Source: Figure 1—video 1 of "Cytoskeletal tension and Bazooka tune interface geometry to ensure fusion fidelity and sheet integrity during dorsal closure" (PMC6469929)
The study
The authors film dorsal closure in living Drosophila embryos, the stage when the right and left flanks of the segmented epidermis, separated by a tissue called the amnioserosa, are brought together. They ask how well the two flanks correspond and what influences this.

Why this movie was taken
It is the unperturbed reference (enGal4-ubi::ECadherin GFP/+; UAS Actin5C GFP/+). ECadherin GFP outlines cells; Actin GFP, driven by engrailed Gal4, labels the posterior compartment of each segment ('stripes'); the unlabelled compartments between are 'interstripes'. Both markers are GFP, shown together in one grey panel. Dorsal view, anterior left, so the upper and lower flanks are right and left. Confocal, maximum projections of sections 1–1.2 µm apart. The printed clock runs from 0.0 to 200.4 min; about 166 distinct images, so roughly 1.2 min apart if evenly spaced. Yellow arrowheads, where present, mark a cell the authors follow. Scale bar 20 µm.

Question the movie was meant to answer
How do the stripes, their cells and the tissue between the flanks change over time, and how do opposite stripes end up relative to each other?

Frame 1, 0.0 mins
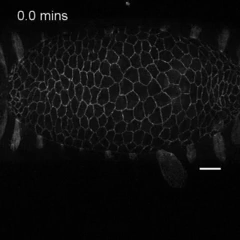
The dorsal side of this embryo is still covered by the amnioserosa, a single sheet of large flat cells that bridges the gap between the right and left epidermis and will not itself become larval skin. In dorsal closure generally, amnioserosa cells pulse, contract their apices and drop out, while an actomyosin cable along the leading edge of each flank and zippering at the two corners (canthi) bring the flanks together. Filopodia and lamellipodia then help opposing cells recognise partners of the same segment and compartment. Engrailed-driven Actin GFP marks posterior compartments, so the movie can test how faithfully each stripe meets its counterpart.

Closure is at an early stage: the opening is a broad ellipse about 110 µm across, and ECadherin outlines a continuous sheet of polygonal cells. The largest, about 15 µm wide, lie centrally and toward the posterior, while cells near both canthi are smaller or narrower, perhaps because contraction or crowding is more advanced there. Only the dorsal tips of stripes reach the imaged depth, as short patches along both margins, probably because the flanks curve away. A dim, speckled oval much larger than any stripe tip lies against the left margin; whether it belongs to the epidermis cannot be settled from one frame. Pairing cannot yet be judged.

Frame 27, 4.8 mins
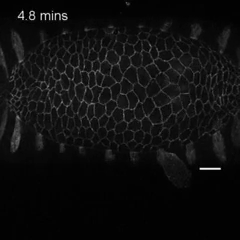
The amnioserosa cells are pulsing individually rather than shrinking as a sheet. Near the middle of the sheet, one small cell narrows and its ECadherin borders crumple by 1.2 min, then it widens again by 4.8 min, while other cells narrow at different times. In other work, such cycles last a few minutes (1.5–6 min, PMC4656187) and come from transient actomyosin networks under the apex. Wavy borders would fit membrane left slack by contraction, though neither myosin nor tension is shown here. No cell clearly drops out, and neither canthus has visibly zippered.

The flanks have begun to edge into view: more of the small stripe tips now show along both margins, although the opening has barely narrowed. Because both sides gain, the flanks are probably moving dorsally, but a slight change of focal depth could contribute. A stripe tip of ordinary width also begins to emerge beside the dorsal end of the dim oval on the left flank, so the oval is probably a separate object rather than an unusually broad stripe.

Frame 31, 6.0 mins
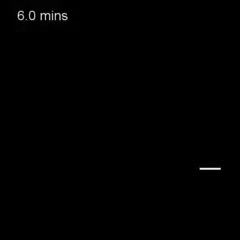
Nothing can be said about the embryo at this time point, because neither ECadherin GFP nor Actin GFP gives any signal, even after strong brightening, and only the clock and scale bar remain. This is almost certainly a missed or blank acquisition, not a biological event. Two different proteins, in amnioserosa and epidermis alike, would have had to disappear together within 1.2 min of an intact sheet being imaged. Junction disassembly or cell death would be expected to leave residual or scattered fluorescence, and bleaching would normally dim the tissue progressively.

The amnioserosa cells presumably kept pulsing, but with cycles of only a few minutes, one lost time point can hide part of a contraction or relaxation. Individual pulses therefore cannot be followed through this gap, and the apparent dorsal movement of the flanks is neither supported nor weakened.

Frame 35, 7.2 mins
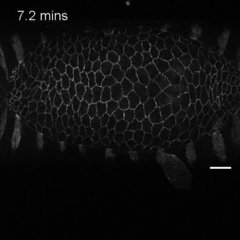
The amnioserosa is intact and still under way with early closure, which confirms that the blank time point was a missed acquisition. ECadherin again outlines an unbroken sheet with no hole or scar, and the opening is still about 110 µm across, so the flanks have not measurably advanced over these few minutes. Neighbouring cells still differ in apical size and in how wavy their borders are, as expected if they pulse out of phase. One very small cell near the anterior canthus has bright, tight borders. It could be contracting or starting to leave the sheet, but one time point cannot separate these.

At the anterior end, stripes on both flanks carry a bright spot where they meet the amnioserosa. This may be actin gathered at the leading edge, although junctional ECadherin shares the GFP signal. On the left flank, the dorsal tip of a normal-width stripe is now distinct from the larger dim oval behind it, so that stripe is not unusually broad. Opposite stripes remain too far apart to judge pairing.

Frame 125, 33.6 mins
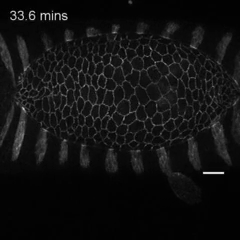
The flanks have become engaged before the gap has closed much. At its middle the opening narrows only from about 110 to 108 µm, but its ends taper inward and the posterior canthus is now in view, so the ellipse has become more eye-shaped. This fits early zippering, though no fused seam is resolved. Left-flank stripes gradually come to show about twice their earlier length, probably combining dorsal–ventral cell stretching with more of the curved flank reaching the imaged depth. Many stripe tips on both flanks now end in a bright bar, supporting actin enrichment at the leading edge, where a cable is expected.

The amnioserosa remains unbroken. Some of its largest posterior cells are smaller, consistent with net apical contraction, although pulsing alone could contribute.

Nine stripes per flank now face each other across the opening. Most are offset by about 2–4 µm and the fifth pair from the anterior by about 6 µm, so coarse register exists well before contact.

The dim oval beside one left stripe keeps its size while drifting ventrally, opposite to the flank's dorsal advance. It is therefore a separate object, not epidermis moving with that flank, and its identity is unknown.

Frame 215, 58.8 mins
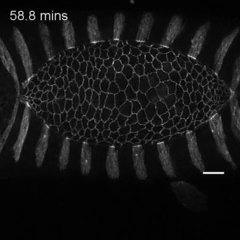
Closure is now clearly under way: the flanks advance and the canthi move inward. The opening narrows from about 108 to 99 µm, much faster than the roughly 2 µm lost earlier, and shortens by about 14 µm. At both canthi, a matching pair of stripes now appears to meet at the midline, probably by zippering, although the seam is not resolved.

The amnioserosa remains unbroken while its exposed area falls by roughly 15%, so its cells must be contracting, leaving the sheet or being tucked under its edges. Sharper bars at the stripe tips support a strengthening actin cable, which could be pulling alongside it.

Right-flank stripes near the middle roughly triple in visible length, more than stretching plausibly explains, so more of the curved flank has probably reached the imaged depth.

Most facing stripes are offset by only 3–4 µm, but the fifth pair from the anterior slips further out of register, from about 6 to 10 µm, so the two flanks do not advance as mirror images.

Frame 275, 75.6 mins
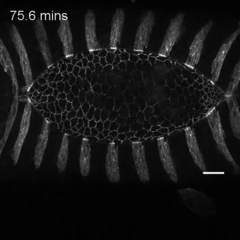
Closure is speeding up: the opening narrows from about 99 to 88 µm in 17 min, roughly twice the previous rate, and both canthi creep inward. The second stripe pair from the anterior canthus halves its separation to about 11 µm, as expected ahead of the zipper, while straight, bright tips fit a tensioned leading-edge actin cable. The right flank gains most ground, though a slight roll or drift of the embryo could contribute.

The central amnioserosa progressively loses its ECadherin outlines, starting posteriorly near 64 min. This is probably not junction loss: faint polygons persist, no tear gapes, and stripes on both flanks show more of their ventral ends, so the imaged stack has probably shifted deeper, missing the domed sheet's top.

Facing stripes come into better register before contact. Several middle pairs go from 3–4 µm to about 1 µm apart, and the fifth pair from about 10 to 7 µm. Filopodia could not span this gap, so tissue-scale movement is likelier; the right stripes mostly shift anteriorly.

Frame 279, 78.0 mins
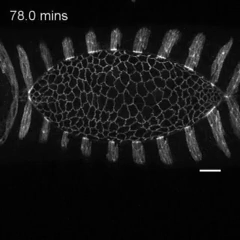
The amnioserosa has kept its junctions throughout: ECadherin again outlines an unbroken sheet, with the largest cells in the centre and smaller ones toward both canthi. Such complete reassembly within 2.4 min is implausible, so the earlier central fading was a focal effect, as suspected. The stripes lose their ventral ends on both flanks while their tips hold position or advance, so this is refocusing to a shallower depth, not retraction.

Meanwhile the second stripe pair from the anterior makes its first contact. The near ends of its bright tips, roughly 6 µm apart before, now touch and form a continuous arc around the canthus, but most of each tip still borders amnioserosa, so the pair is not yet sealed. Zippering probably draws these matching posterior compartments together. In other embryos filopodia can span such a gap, but none are resolved here, and the depth change may exaggerate the speed.

The opening narrows by only about 2 µm, near its recent rate. The fifth pair remains offset by about 7 µm, so contact at the canthus has not measurably corrected register farther along.

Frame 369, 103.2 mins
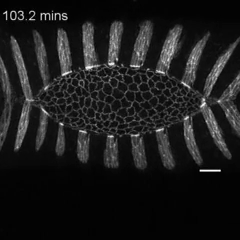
Both canthi are now zippering while the flanks keep closing at about 0.8 µm/min, slightly faster than before. The opening narrows from about 86 to 66 µm and shortens by roughly 20 µm. At the anterior canthus, the second pair's arc shrinks to a point near 90 min, then becomes a short seam along the midline, so its tips seal progressively rather than all at once. Posteriorly, the next matching pair, about 25 µm apart at first, now nearly touches.

Both canthi shift toward the left flank, so the embryo drifted or rolled; relative to the midline, the two flanks advance about equally, and the right flank's apparent lead is largely an artefact.

The amnioserosa loses roughly a third of its exposed area yet stays unbroken, with smaller cells crowded near the anterior canthus, consistent with contraction and tucking under.

The sixth to ninth pairs lie within about 1 µm, but the fourth is now offset by 4–5 µm, up from about 3, and the fifth by 7–8 µm. In both, the right actin bar has become much wider than its partner, so unequal leading-edge widths, not just displacement, probably contribute.

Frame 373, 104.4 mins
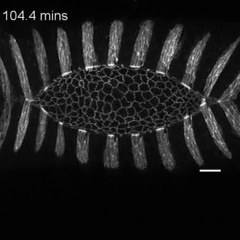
The two flanks keep closing while the amnioserosa stays unbroken, but 1.2 min is too short for a new stage. Facing middle stripes draw about 1 µm closer from both sides, which fits the earlier rate of roughly 0.8 µm/min, and neither canthus moves measurably.

Amnioserosa cells still change shape individually. A small, bright-bordered cell near the right flank, anterior to the middle, goes from a round ring to a narrower one. That could be one pulse or the start of leaving the sheet, and this interval cannot separate them.

The fifth pair remains offset by about 8 µm. Its right bar continues posteriorly as a dimmer tail, whereas the next right stripe's bar covers only the anterior part of its tip. Leading-edge actin therefore does not mirror stripe width everywhere, so bar centres are an imperfect measure of register. The reason is unknown; differences in the number or shape of the leading-edge cells could explain it.

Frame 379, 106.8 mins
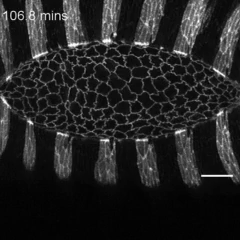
The flanks are still closing on an unbroken amnioserosa, now imaged about 1.5 times larger. The middle pairs draw about 4 µm closer, from roughly 66 to 62 µm, while stripe spacing along the embryo stays constant, so this is not a scaling artefact. That is about twice the recent rate, but an unrecorded pause or refocusing could inflate it. Both canthi are at or beyond the edge of view, so zippering cannot be followed.

The added detail shows stripe cells as long, thin dorsal–ventral columns and amnioserosa borders as jagged, which fits slack membrane in pulsing cells. In several stripes on both flanks, bright actin covers only the anterior part of the tip, while a dimmer posterior strand, separated by a dark gap, carries no bar. Some strands reach the margin; others, as on the sixth right and seventh left stripes, stop roughly 3 µm short. Cells may therefore be rearranging at the segment boundary, but the strand's identity is not shown.

The fifth pair stays about 8 µm off and the fourth 5–6 µm, its right bar also wider than its partner; more posterior pairs align within 1–2 µm.

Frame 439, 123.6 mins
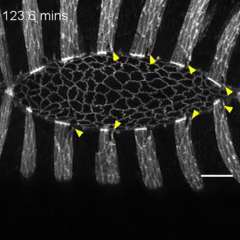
Zippering is sealing the next matching stripe pair. At the anterior canthus, the third pair closes from about 15 µm apart and ends as one bright junction, while the posteriormost pair in view halves its gap to about 13 µm. The middle narrows from about 62 to 48 µm at the earlier 0.8 µm/min, so the recent faster spell was not sustained.

Many central amnioserosa cells become elongated along the anterior–posterior axis. The sheet stays unbroken, so the advancing flanks may be compressing it, or its cells contracting unevenly.

The leading edge is also gaining cells. On the sixth right stripe, the posterior strand's bright tip starts a few micrometres short of the margin and reaches it by about 116 min; the arrowheads mark such strands as they arrive. In other work, an anterior-compartment mixer cell crosses the segment boundary here, and a posterior-compartment cell from more ventral epidermis then inserts into the edge behind it (PMC2882433). The dark gap is probably the mixer cell and the strand that intercalating cell.

The fifth stripes' offset falls from about 7 to 4 µm (about 6 if the right bar's dim tail is counted), but the sixth and seventh right stripes also shift about 2 µm anteriorly relative to their partners, suggesting bulk sliding rather than selective correction.

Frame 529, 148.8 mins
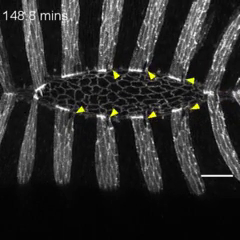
Closure continues on two fronts: the flanks advance at the same 0.8 µm/min, from about 48 to 29 µm apart, while zippering shortens the opening by roughly 30 µm. The posterior pair touches by about 137 min, and its tips form one continuous bright junction soon after 140. At the anterior canthus the fourth pair closes from about 25 to 6 µm, with fine bright strands between the tips, possibly protrusions.

The amnioserosa loses about half its exposed area without tearing. Its cells lengthen further along the anterior–posterior axis but each keeps most of its area, so the loss comes largely from fewer cells being exposed, by tucking under or dropping out. Borders look somewhat smoother, although cell outlines are not measurably straighter; in other embryos junction removal keeps straightness nearly constant as cells shrink (PMC6291457).

The fourth pair's offset shrinks from about 5 to 3 µm near the zipper, hinting at local correction. The fifth stripes stay about 4 µm off (5–6 including the right bar's tail), while the sixth to eighth end within 1–2 µm.

On the seventh left stripe, a thin process grows from the posterior strand to the margin by about 126 min, probably another posterior cell inserting behind a mixer cell. The other strands persist; one on the left flank gains a clearer bright spot set back from the edge, identity unknown.

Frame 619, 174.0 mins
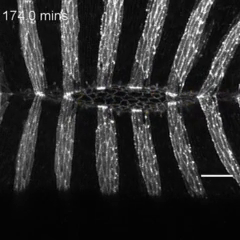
Zippering now dominates closure: the opening shortens by roughly 40 µm, while its middle narrows from about 29 to 14 µm, slightly slower than before at about 0.6 µm/min. The fourth pair seals by about 160 min. The fifth touches at its anterior ends near 169 min and is closing like a V at 174; the eighth comes within about 6 µm.

The fifth pair's persistent offset is corrected locally. Its stripes are about 4 µm apart at first, about 2 µm by 155–160 min, and less than 1 µm by about 167 as the canthus arrives. The left bar does most of the moving, sliding roughly 4 µm posteriorly, while the right bar's anterior end stays put and its dim tail persists. The neighbouring sixth and seventh pairs slide only about 1 µm, so bulk movement cannot explain this. Pulling through direct contacts or by the approaching canthus could, though no filopodia are resolved.

The amnioserosa loses about 70% of its exposed area without tearing. Fewer cell rows span the gap, so cells must be tucked under or dropping out as well as contracting.

On the seventh right stripe, the bright part of the posterior strand comes to lie farther from the margin, so the inserted cell's edge has dimmed, narrowed or withdrawn; which of these is not resolved.

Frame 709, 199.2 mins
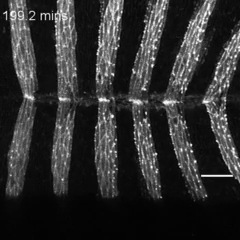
The two flanks finish closing: the fifth pair completes its seal by about 176 min, then the opening seals inward from both canthi, the eighth pair by about 184, the sixth by about 190, and the seventh last, at about 191. The seventh pair's gap closes at roughly 0.5 µm/min, then about 1 µm/min near the end, probably because the converging zippers add to leading-edge and amnioserosa pull.

The amnioserosa disappears from the surface without tearing, leaving only faint, disordered ECadherin along the seam. It has probably been internalised; in other embryos the internalised tissue then dies by apoptosis (PMC12402285), but death cannot be seen here.

The seventh pair's offset first grows to about 3 µm, and its joined bars remain slightly stepped, so contact does not make register exact. Every visible stripe nevertheless meets its counterpart, and several dark gaps behind the bars, probably mixer cells, also face each other.

Sealed interstripes re-expand: the fourth and fifth pairs go from about 18 to 22 µm apart, perhaps as tissue bunched by zippering relaxes. The actin bars persist across most seams at steady strength, but the fifth pair's becomes clearly smaller after sealing, perhaps because its actin is starting to clear or its two edges are merging into one.

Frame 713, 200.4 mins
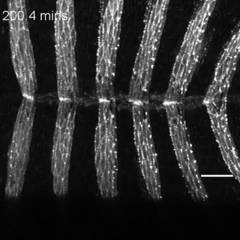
The closed epidermis is essentially stable over this last 1.2 min: all six visible stripe pairs stay joined and no gap reopens, so the seam holds mechanically even though ECadherin between the stripes is still faint and disordered. Bright actin bars persist at every midline junction, the fifth pair's being the weakest, and none fades further over this interval.

The fourth pair shifts anteriorly by roughly 0.5 µm on both flanks while the pairs behind it barely move, leaving it about 23 µm from the fifth. This could continue the relaxation of the sealed interstripe, but a step this small is near measurement error.

The seventh pair's slight step remains, so matching is faithful by compartment without being exact at the cell edges. Behind the fifth pair's bar, thin posterior strands from the two flanks, probably the inserted posterior cells, appear to meet at the seam, bordering facing dark gaps. Probable mixer cells may therefore pair too, though their identity is unmarked.

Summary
Dorsal closure here combines an amnioserosa that shrinks beneath the surface, two advancing epidermal flanks with actin-rich leading edges, and zippering at both canthi. At first (0–34 min) individual amnioserosa cells pulse while the opening barely narrows (about 110 to 108 µm). Bright actin bars become clearer at stripe tips by 33.6 min. Closure then accelerates to about 0.8 µm/min, reaching 66 µm at 103.2 min, 48 µm at 123.6 min and 29 µm at 148.8 min. The amnioserosa never tears; its cells contract, lengthen along the anterior–posterior axis and become fewer at the surface, probably by tucking under or dropping out. Meanwhile thin posterior strands reach the leading edge in several stripes (about 116 and 126 min in two clear cases), so the edge itself is being remodelled. Zippering seals stripe pairs successively from both ends, the fourth by about 160 min, the fifth by about 176 min and the seventh last, near 191 min. At 200.4 min the flanks remain joined, with actin bars still along the seam. Cable tension, amnioserosa pull and filopodial matching are known from other work; this movie measures no forces and resolves no filopodia clearly.

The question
The movie answers this partly, and clearly at compartment level. Facing stripes are already in coarse register at 33.6 min; stripe cells form long dorsal–ventral columns while the amnioserosa disappears, and every visible stripe joins its counterpart (200.4 min). Matching is not exact cell by cell: the seventh pair's bars remain slightly stepped. The fifth pair is about 8 µm off near 104 min. Its stripes fall to about 4 µm by 123.6 min, while neighbouring pairs slide too, then from about 150 min lose the remaining offset by about 167–169 min as the zipper arrives, while neighbours barely move. This suggests late local correction. What drives it is unresolved, because junctional and cytoplasmic GFP share one channel, interstripe actin is unlabelled, and this is one unperturbed embryo.

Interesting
1. From 106.8 min, several stripes show a dark gap behind the actin bar, bordered by a thin posterior strand that reaches the margin (arrowheads); some gaps face each other at the end. They are probably mixer cells from the neighbouring compartment, with posterior intercalating cells inserting behind them (moderately sure). In other embryos this adds leading-edge cells, and blocking JNK in anterior compartments stops it and mismatches about half the segments (PMC2882433). Label anterior cells with patched-Gal4, track both cell types, and ablate single ones to test register.

2. Fourth and fifth right bars are wider than their partners, and the fifth's offset disappears mainly because its left bar slides about 4 µm posteriorly, while the right bar's dim tail persists. Unequal edge widths could create mismatch, and pull from the approaching canthus could correct it (fairly sure of the movement, unsure of cause). Count edge cells, image myosin, and laser-cut single bars.

3. From about 124 min, bright puncta accumulate along stripe borders, more densely in posterior stripes, and persist to the end. They could be actin-rich vertices, or early hair or denticle precursors (unsure; focus and rising brightness may contribute). Separate actin and ECadherin into two colours and film longer.

